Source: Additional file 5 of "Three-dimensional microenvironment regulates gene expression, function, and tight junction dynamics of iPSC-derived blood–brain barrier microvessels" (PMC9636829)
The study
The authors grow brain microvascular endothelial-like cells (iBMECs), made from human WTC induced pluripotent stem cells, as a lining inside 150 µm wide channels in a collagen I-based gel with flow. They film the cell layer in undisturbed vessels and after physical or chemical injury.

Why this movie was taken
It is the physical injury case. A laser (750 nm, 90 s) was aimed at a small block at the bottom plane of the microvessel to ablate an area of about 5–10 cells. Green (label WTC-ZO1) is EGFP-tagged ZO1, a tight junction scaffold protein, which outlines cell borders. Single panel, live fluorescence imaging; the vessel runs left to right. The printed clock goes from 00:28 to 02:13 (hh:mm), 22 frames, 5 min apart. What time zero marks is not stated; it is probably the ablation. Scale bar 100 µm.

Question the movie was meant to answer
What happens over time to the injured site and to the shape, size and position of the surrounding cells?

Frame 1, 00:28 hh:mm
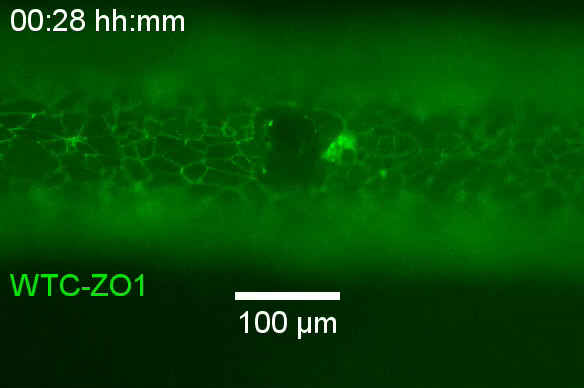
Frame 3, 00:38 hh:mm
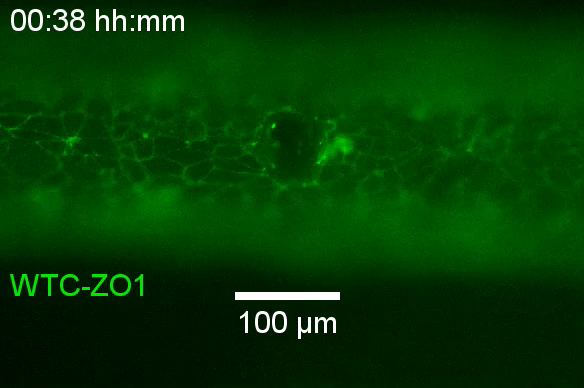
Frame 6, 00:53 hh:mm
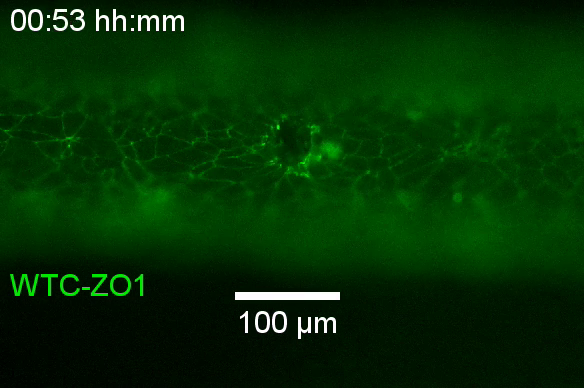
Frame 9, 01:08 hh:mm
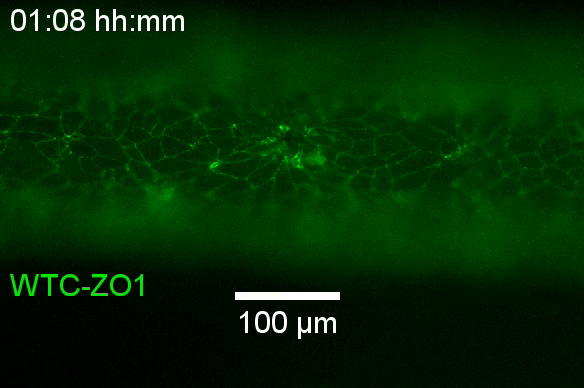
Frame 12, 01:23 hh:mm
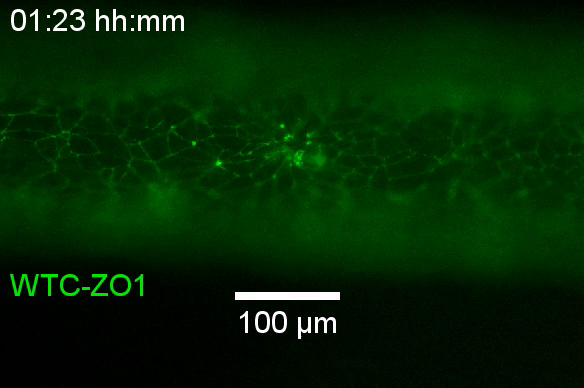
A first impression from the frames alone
A cell several rows back, already outlined by bright ZO1 at the start, collapses to a ring and then a point while the sheet is being pulled. Seen: at 00:28 a rounded cell on this side has a brighter, rounder ZO1 outline than its neighbours. By 00:53 it is a thin sliver, by 00:58 a bright ring about 10 µm wide, and by 01:23 a compact point where several junctions meet. It is not a rim cell, and it collapses while nearby cells are lengthening. Inference: stretch may trigger loss of a cell that was already weak or already contracting, so its early bright outline could predict its fate. Such a loss would also remove area just when the sheet needs more. Similar collapses occur in the study's undisturbed vessel, so one case cannot establish that injury caused this one. The identity of the 00:28 cell with the later point rests on following it by eye across 5 min steps.

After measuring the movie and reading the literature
One cell near the wound collapses and vanishes
About 90 µm from a laser wound in a lab-grown brain vessel lining, one cell shrank to a bright dot within about ten minutes, much as about six cells do in an uninjured vessel, so the film gives no evidence that the injury or the cell's brighter starting outline caused it.

What cannot be tested here comes first. The movie has no death marker, and only one ablated vessel is available, so the cause of the loss is open. One certain collapse was seen.

In this vessel lining the green tag draws the cell borders. The cell picked out by the reader lies about 93 µm left of the wound centre and about 60 µm behind the rim. It can be followed without a break from 00:28 to 01:23 by its corner junctions. It does collapse to a ring and then a point.

The collapse is more abrupt than described. For 20 minutes the cell did not shrink. Its area rose from 370 to about 450 µm2 and its outline lengthened, as expected of a cell pulled with the sheet. It then fell to 192 µm2 at 00:53 and 49 µm2 at 00:58.

Its border was brighter than its neighbours at the start (contrast 42 against 21-26; third of 100), then only modestly above average until the collapse. Total ZO1, corrected for the fading image, stayed flat within about 15%, so the ring is mostly existing border protein packed into a third of the length.

The uninjured vessel shows about six similar collapses. Three allowed a look at the outline beforehand. One was bright (rank 7-25 of about 220), which goes against my first impression; two were average, one of these poorly segmented. Of the other bright objects left of the wound in the injured vessel, three cells clearly persist and the rest cannot be judged. An early bright outline is therefore neither required nor sufficient, although a weak association is not excluded.

With roughly 100-150 cells in view for 1.75 h and the paper's apoptosis rate of about 0.4-0.55 % per hour, about one event is expected by chance.

The paper had dealt with the general case. It uses this collapse as its sign of apoptosis, backs it with nuclear fragmentation (Fig. S8A), plots the sharp fall in area (Figs S9, S12B), and reports no change in apoptosis rate after ablation, from three ablated vessels.

My conclusion: a real collapse, probably ordinary turnover (about 70%). Injury-related loss remains possible (about 22%). The 20% enlargement beforehand fits it, and is not seen in the mean of the seven published apoptotic cells. Counting collapses by distance and prior stretch across ablated vessels, with the nuclear and phase channels described in Methods, would settle it.

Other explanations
1. Injury-related loss (tension, or sublethal laser or debris damage), 1 of 1 certain event. For: about 60 µm from the rim; lengthened and then collapsed while the wound was closing. Against: about 6 control collapses without a wound; rate unchanged in the paper, with only 3 ablated vessels. About 22%.
2. Bright ZO1 outline precedes collapse (compatible with either cause). For: target rank 3/100 in f1, and control cell A rank 7-25 of about 220, so 2 of 4 tested cells. Against: B and C average; the target was picked because it was bright and its brightness fell 20 min before the collapse; of the other bright objects left of the wound in f1, 3 cells clearly persist to f22 and the rest are too blurred, blocked or merged to judge. Cell A also carries a diffuse blur that may inflate its value. About 12% that it is a real predictor.
3. Delamination or live extrusion. Against: its area was rising, not crowded. Not excluded without a death marker. About 5%.
4. Tracking, focus or splice artefact: conserved vertices and a persistent ring moving with the sheet. Under 3%.
5. 'It supplies area when needed': losing about 400 µm2 adds area that neighbours must cover. Reasoning, not measured.

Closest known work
Nearest: PMC9636829 (source, opened): same cells, reporter and collapse shape; collapse rates compared between ablated and control vessels and found not different. What is left over: only that this one cell lengthened first and began with a bright outline, n = 1.
PMC5543552 (opened in passages): iPSC-derived brain endothelial-like cells in 2D; apoptosis and loss seen as pronounced contraction and detachment, 20-40 min. No ZO1 movie or wound in those passages.
PMC9027054 (review, opened in passages): ZO-1 redistribution before, during and after shedding of gut cells, leaving a patch that shrinks. Same signature, other tissue, not wound-linked.
PMC6925126 (opened in passages): wounding of Drosophila imaginal epithelium produces dying cells extruded through JNK and Slit-Robo. Same idea as rival 1; stretch not tested in the passages read.
PMC12571905 (opened in passages): phase-bright junctions precede live extrusion of crowded MDCK cells, rarely (about 3%) apoptotic extrusion. Nearest to 'bright outline predicts', but it is phase brightness from shrinkage under crowding; this cell was enlarging.
PMC7810754 (opened in passages): mechanics of apoptotic extrusion in MDCK.

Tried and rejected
My first reading that control cell A had no bright outline came from looking at crops; measurement went against it and it is withdrawn. Watershed failed for the target at f5, f7, f8, so its areas are hand traced; it also split control cell B in f1, f5 and f9 and gave unstable areas for C, so those ranks are weak. The automated search for newly bright spots recovers the target and evident control collapses but has many false hits from focus change, so control counts are by eye. A second bright structure right of the wound (x 445-465, f6-10) condenses, but its outlines are too blurred to call a collapse; counting it would make 2 in the main movie. Dependence on distance from the wound or on prior stretch cannot be tested with one certain event. Literature searches found no direct match for stretch- or wound-triggered single-cell loss in such a layer.

